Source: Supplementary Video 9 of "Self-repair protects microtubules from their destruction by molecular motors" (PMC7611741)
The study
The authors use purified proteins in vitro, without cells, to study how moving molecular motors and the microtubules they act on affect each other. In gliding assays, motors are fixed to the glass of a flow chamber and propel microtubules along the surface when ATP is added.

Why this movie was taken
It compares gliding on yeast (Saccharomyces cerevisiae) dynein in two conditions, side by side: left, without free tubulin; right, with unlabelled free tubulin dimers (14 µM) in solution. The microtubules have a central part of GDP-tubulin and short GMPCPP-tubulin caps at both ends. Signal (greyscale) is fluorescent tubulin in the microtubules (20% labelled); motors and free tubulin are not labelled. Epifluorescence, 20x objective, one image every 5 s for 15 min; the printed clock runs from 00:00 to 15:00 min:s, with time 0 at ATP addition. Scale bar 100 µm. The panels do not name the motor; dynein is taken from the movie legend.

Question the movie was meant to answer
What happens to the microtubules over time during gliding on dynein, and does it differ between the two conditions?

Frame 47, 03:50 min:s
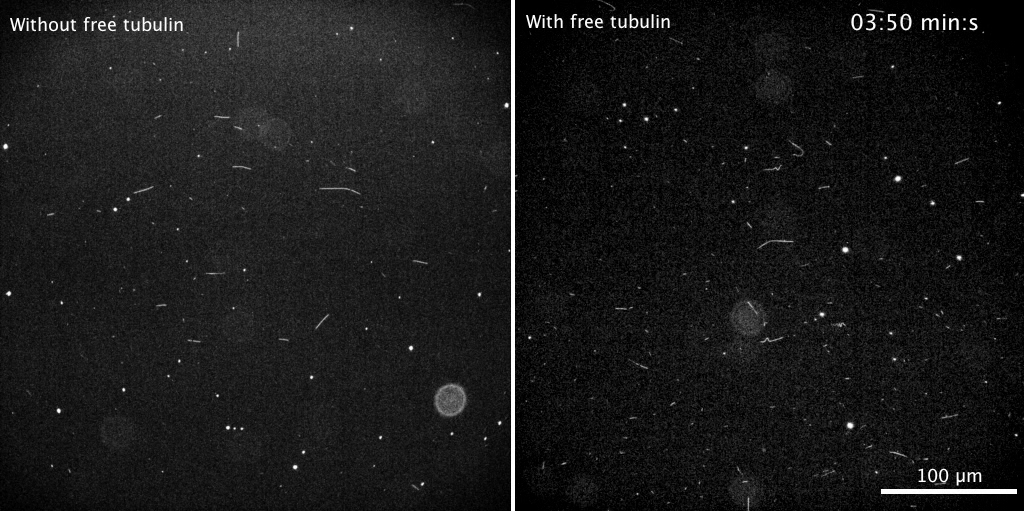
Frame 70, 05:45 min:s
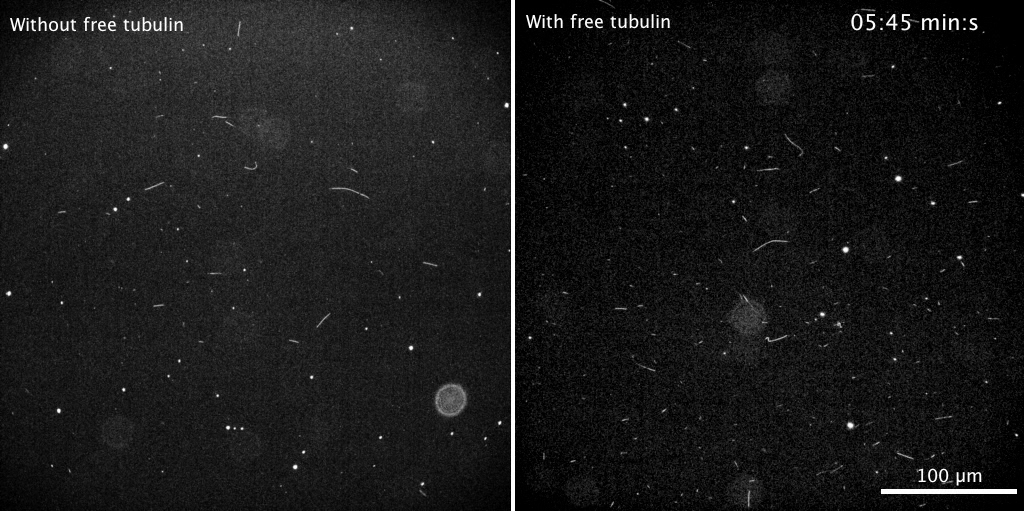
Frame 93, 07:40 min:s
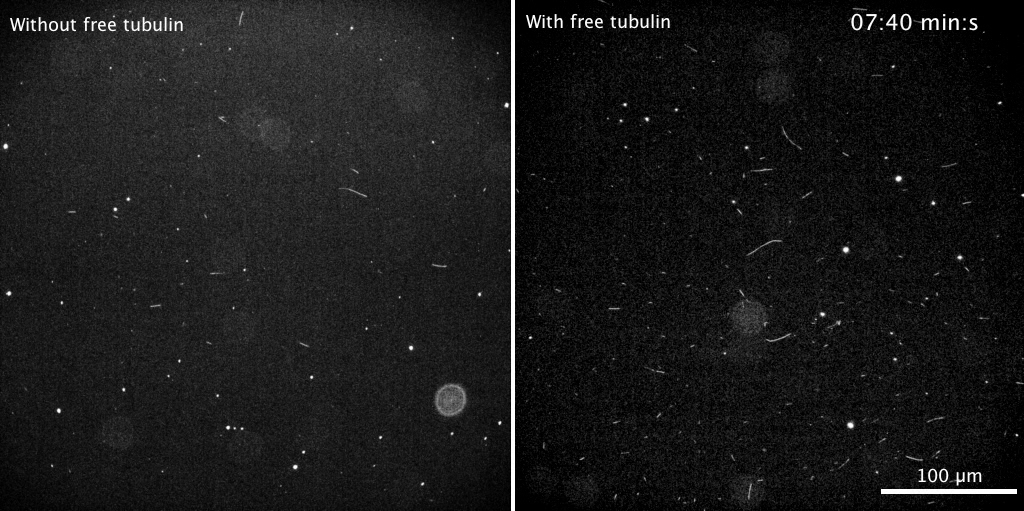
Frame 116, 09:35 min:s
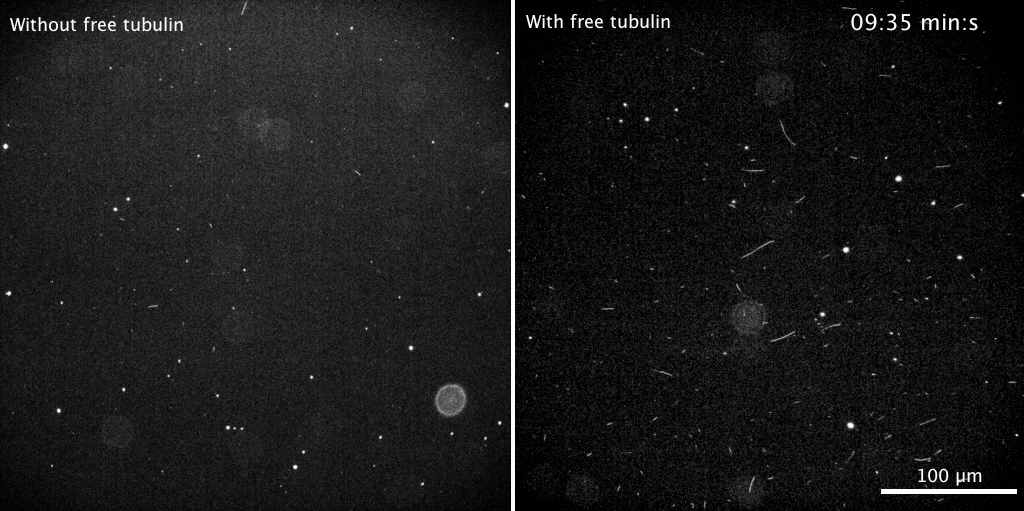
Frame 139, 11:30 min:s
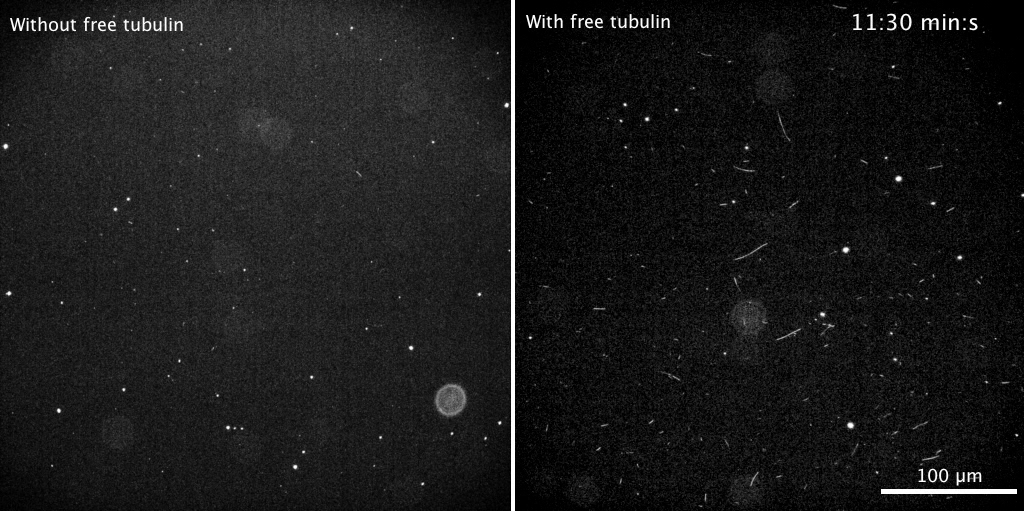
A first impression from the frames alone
The rear segment dims before it disappears, a possible visible precursor of lattice failure. Seen: the filament is fairly even in brightness earlier, but by 07:40 its rear is clearly fainter than its front. That rear part is then lost within one 5 s step at about 08:05, before end-driven shortening of the rest. Established: a complete lattice should keep constant label per length apart from uniform bleaching. Inference: part of the wall may have been lost first (missing protofilaments or sheet-like opening), which would be direct evidence of lattice wear before collapse. Local lift out of focus or an overlapping second filament in the front could look the same.

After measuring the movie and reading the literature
A microtubule's rear dims before it collapses
In one of six followed microtubules gliding on dynein without spare tubulin, the rear 7 µm became about a third dimmer than the rest over roughly a minute and a half and then vanished in one 5-second step just before the remainder shrank away; loss of part of the tube wall fits this, but was not tested.

First, the limits. The growing dim rear is one event, in one of six filaments followed in this panel. Protofilament number, polarity and light damage cannot be tested in these files, and the four other movies opened gave no confirmed repeat.

Microtubules gliding on dynein without free tubulin shrink and vanish. The reader saw the longest survivor dim at its rear before that rear disappeared, and suggested partial loss of the wall.

The dimming is real. A kymograph shows a dim plateau growing forward from the rear. The rear was as bright as the rest in frames 20-40 (ratio 1.01), then 0.57-0.71 in frames 74-97. The dim stretch lengthened from about 3 px at frame 69 to about 10 px, or 7 µm, by frame 87, then held. It vanished between frames 97 and 98, and the remainder shrank from the old boundary at full brightness, at about 0.5 µm/s.

Simple artefacts do poorly. The dim part is not visibly broader at half height, though its second-moment width is slightly larger, and the same glass carried full brightness earlier. Front and rear are compared within frames, which removes display scaling and even bleaching. The serious rival is two overlapping filaments. Against it, the bright part has ordinary brightness (164, against mostly 150-207) and collapsed as one unit.

Several measurements count against wall loss. An earlier dim rear, at frames 46-53, mostly recovered with almost no change in length, which lost wall could not do without free tubulin. The dim ratio drifted upwards. With free tubulin, another filament kept a dim front segment at about 0.6 for 12 minutes and did not fail, so a two-level filament is no warning sign by itself. A screen found dim ends no more often without free tubulin than with it, and also in stabilised controls. Of the other filaments, one dimmed mildly and the rest did not. I hold single-tube wall loss at about one in two, and 'precursor' in the causal sense is untested.

The source paper already says that most breaks, in gliding and motility assays, followed a local loss of fluorescence, and proposes loss of tubulin dimers (Fig 2K). Its dynein gliding figure plots only total length. Kinesin gliding is known to split microtubules into bundles of about half brightness, from the leading end. What is left as new is one example of a rear stretch that dims progressively, about ten times more slowly than the final collapse. A test needs unsaturated or label-free imaging of many filaments, with polarity marked and low light.

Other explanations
1. Overlap of two filaments, one shortening or sliding (about 0.25). For: 0.57-0.71 is near the expected 0.5; sliding could explain the reversible dimming at frames 46-53; a with-free-tubulin filament has a dim front segment of about 10 px at about 0.6 of the rest, stable for 12 min. Against: ordinary brightness of the bright part; no second filament emerging in front; bright part collapses together from the boundary.
2. Light-driven lattice damage or local bleaching (about 0.15, as cause or contributor). The authors note photodamage; no dark control in this movie. Plain bleaching should not make a moving sharp step.
3. Native label patchiness (about 0.05). Against: the same stretch was 1.01 earlier and the boundary moves along the filament.
4. Defocus or lift of the tail (about 0.05). Against: narrow FWHM and flat plateau; for: the slightly larger second-moment width and the reversible episode.
5. Display scaling or repeated frames: excluded, since front and rear are compared within one frame.

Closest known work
Nearest: PMC7611741 (source, opened): dimming before breakage ascribed to dimer loss, in gliding and motility assays; differs in being described as local, with no measured growing terminal plateau.
PMC5175155 (opened): surface-bound kinesin-1 splits gliding microtubules into protofilament bundles of 50 ± 14% of the parent intensity, starting at frayed LEADING ends, with bundles seen leaving. Same: partial wall, about half brightness, gliding. Differs: kinesin, leading end, bundles seen to leave; here dynein, capped GDP lattice, rear end, no bundle seen.
PMC5522458 (opened): high-speed AFM of protofilaments splitting from leading ends on kinesin.
PMC9233703, PMC6035287, PMC7280784: abstracts only, seen in searches; force to extract tubulin, CLASPs and lattice repair.
Left as new: one example of a dim stretch growing from the rear end, with its ratio and rate, on dynein.

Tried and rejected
- Automatic dim-end screen: finds the target in frames 80-83, but dim ends make up 11% of filament-frames in the main left panel, 26% in the main right panel, 10% and 13% in Video 8 left and right, 6% with taxol and 12% with GMPCPP. It does not favour the no-tubulin condition, so no frequency is claimed.
- Two-step fit before frame 46, and at some frames between 55 and 70: unstable; not used.
- First kymograph of the with-tubulin filament: wrong axis; redone.
- Video 3 intensity: saturated; only the position of dips is usable.
- Filament F tracking failed, G was partly off-track, and bright spots in C, H and I look like crossings or debris; none used as a positive.
- With free tubulin, filament H has uneven brightness from the start (rear/mid 1.14-1.51), another sign that label or overlap alone can give such ratios.

